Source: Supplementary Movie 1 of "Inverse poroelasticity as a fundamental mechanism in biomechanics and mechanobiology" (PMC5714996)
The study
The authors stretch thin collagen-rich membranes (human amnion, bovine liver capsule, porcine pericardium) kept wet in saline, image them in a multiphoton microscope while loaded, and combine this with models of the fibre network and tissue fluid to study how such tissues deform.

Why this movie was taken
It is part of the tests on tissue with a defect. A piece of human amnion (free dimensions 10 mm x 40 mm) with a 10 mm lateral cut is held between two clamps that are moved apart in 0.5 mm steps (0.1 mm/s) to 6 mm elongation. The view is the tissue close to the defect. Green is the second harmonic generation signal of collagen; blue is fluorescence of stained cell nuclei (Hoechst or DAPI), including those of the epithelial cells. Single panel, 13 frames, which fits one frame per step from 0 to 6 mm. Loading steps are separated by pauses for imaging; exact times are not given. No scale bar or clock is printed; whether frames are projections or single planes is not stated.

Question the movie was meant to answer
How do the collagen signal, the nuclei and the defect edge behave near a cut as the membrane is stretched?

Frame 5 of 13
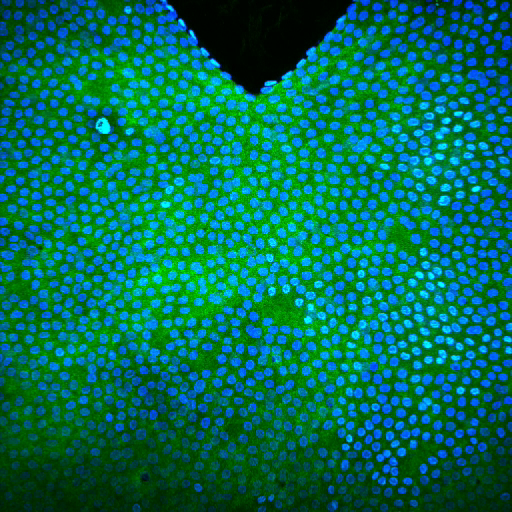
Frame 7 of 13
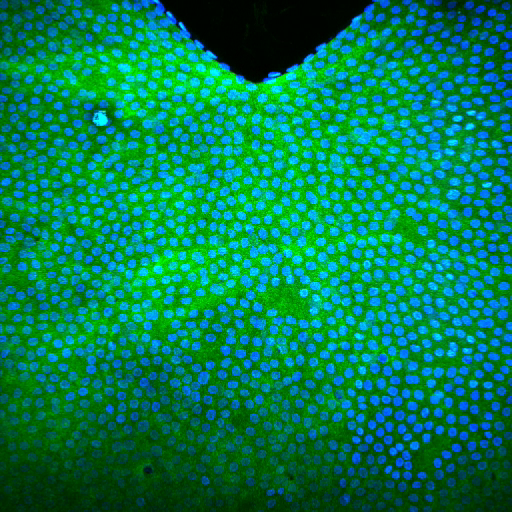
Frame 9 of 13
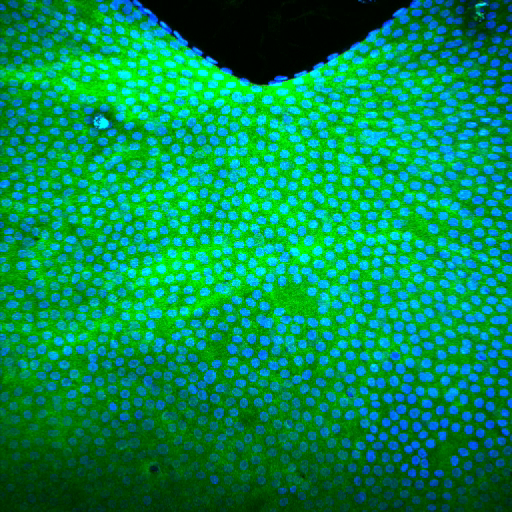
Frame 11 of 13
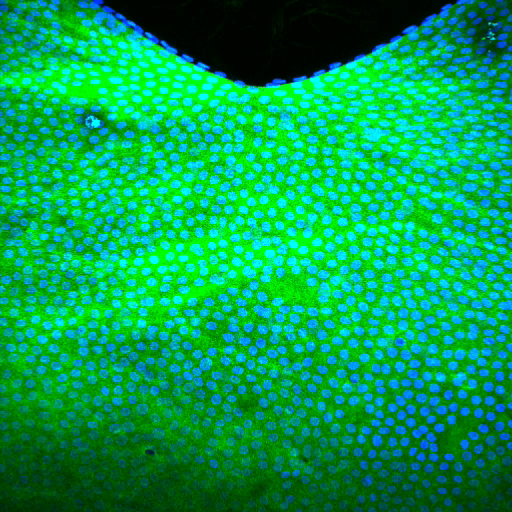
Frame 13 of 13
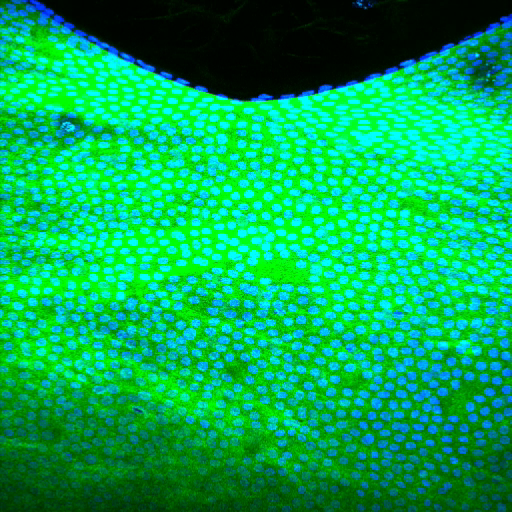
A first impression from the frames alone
Sideways contraction starts late, accelerates, and reaches the far tissue almost in one step. Seen: rough landmark reading from the contact sheets shows the tip-to-patch distance growing slightly to about frame 8, then shrinking by a few percent in total to frame 11, then by roughly 7-9% in each of the last two steps. The patch-to-pore distance far ahead is nearly flat to frame 10, shrinks a few percent per step to frame 12, then falls about 12% in frame 13. Clamp steps are nominally equal. Established: collagen networks that recruit and buckle fibres contract nonlinearly. Inference: contraction may spread as a front from the freed edge inward, or the far tissue may cross a threshold such as fibre buckling or sheet wrinkling. A slip of the clamp or a tilt of the sheet would also give a jump.

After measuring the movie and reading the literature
Tissue ahead of a cut widens, then narrows
In one stretched piece of fetal membrane, tissue straight ahead of the cut first spread slightly sideways and then narrowed faster and faster, and the far tissue was already narrowing before the last step rather than jumping at once.

The late, accelerating sideways contraction is real in this movie. The claim that it reaches far tissue almost in one step is not. All of this comes from one specimen without depth or force data, so causes are untested.

I followed 1,150 nuclei through all 13 frames. In 21 of 21 windows straight ahead of the cut, tissue first widens by more than 1% and then narrows; with principal stretches the count is 19 of 21 for the widening. Peak widening in depth strips is between 1.5 and 6.1%, depending on how wide a column is used. The last step is the largest in 52 of 53 windows across the field, but the step before it is already contracting in 53 of 53. The windows overlap and are not independent samples. Far strips contract about 2, 4 and 8% in the last three steps, slightly less at the end than a doubling trend predicts. The reader's 12% was not recovered: the separation along the cut direction falls 9.0%, the straight distance 3.7%.

Several measurements limit the explanation. I first thought narrowing began at one local stretch, 1.07-1.10. Ahead of the tip this holds in 17 of 21 windows, but in only 12 of 21 using principal stretches and 29 of 53 over the field; eight flank windows show no reversal at all. Without the tip strip, stretch and clamp step predict contraction equally well, and depth adds further information. A universal threshold is therefore not supported. An onset moving inward from the free edges remains possible, and would be hard to tell from ordinary stress gradients.

Tilt would foreshorten nuclei and tissue alike, yet far nuclei shortened 7% where tissue shortened 13%. That argues against tilt as the main cause, but blur and saturation mean a small tilt is not excluded. Lengthwise stretch shows no jump, so clamp slip is unlikely.

The most likely cause is ordinary for this tissue: collagen networks contract strongly sideways as they are stretched, and the loading ahead of the notch becomes more uniaxial as it opens. The second part is inference. The source paper already reports Poisson ratios of about 3 to 5.6 for intact amnion. Its Figure 4 shows the notch at several loads and plots collagen signal and nuclear shape, but not sideways strain; its second supplement only describes the movie. A later paper from the group gives the same general account of the notch tip. What is left as new is small: a measured widening before narrowing ahead of the notch.

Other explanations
1. Contraction front spreading from the free edge. For: onset is later with depth (about frame 4 to 8), step maps darken from the flanks inward, and some flank tissue narrows without a widening phase. Against: ahead of the tip, onset stretch varies less than onset frame (CV 0.13 v 0.27; principal 0.17 v 0.27). Deformation spread by ordinary stress gradients would look the same. About 15% as a separate process.
2. Abrupt threshold in far tissue (buckling, wrinkling). Against: 53 of 53 windows contract before the last step, no excess over a doubling trend, local residuals only 0.23-0.34 px. About 5%.
3. Tilt or broad folding. Frames 10-13: far nuclei shorten 7.4% in y v 13.4% for tissue, widen 6.4% v 9.1% in x. Tilt should foreshorten nuclei and tissue alike. Blur, nuclear stiffness and blue saturation (7-13% of pixels) weaken this test; a small tilt is not excluded. About 5% as main cause.
4. Clamp slip or slack. x-stretch rises without a jump, so slip does not explain the late contraction; slack could contribute to early widening. About 5%.
5. Tracking error: bootstrap errors 0.2-0.7% against 7-16% in the last step. Rejected.

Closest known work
Nearest: PMC5714996 (source, opened). Same tissue, test and movie; reports large contraction rising with uniaxial stretch and compaction at the notch. Left as new: the measured step-by-step sideways strain ahead of the notch, with widening before narrowing.
PMC6377632 (opened in passages): same group and notch geometry, bovine liver capsule; attributes tip compaction to nonlinear fibre response and strong lateral contraction. Passages read give reference, loaded and unloaded states, no stepwise transverse strain.
PMC8941416 (opened in passages): skin contracts or expands laterally according to fibre direction, and Poisson ratio rises with strain along the tension lines. Intact skin; sign differs between specimens rather than reversing in one loading.
PMC9174476 (not opened; search abstract): fibrous gels under confinement, biaxial Poisson ratio; no cut.

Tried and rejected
One-step far jump: rejected. Universal onset stretch of 1.07-1.10, claimed in my first draft: withdrawn after the whole-field test (29 of 53; 8 without reversal). Column-width check: onset stretch moves between 1.061 and 1.104 with half-width 50-110 px. Separating stretch from clamp step without the tip strip: failed. Tilt and fine wrinkling: not favoured, not excluded. Collagen brightness not used: 15% of green pixels saturated in frame 13.

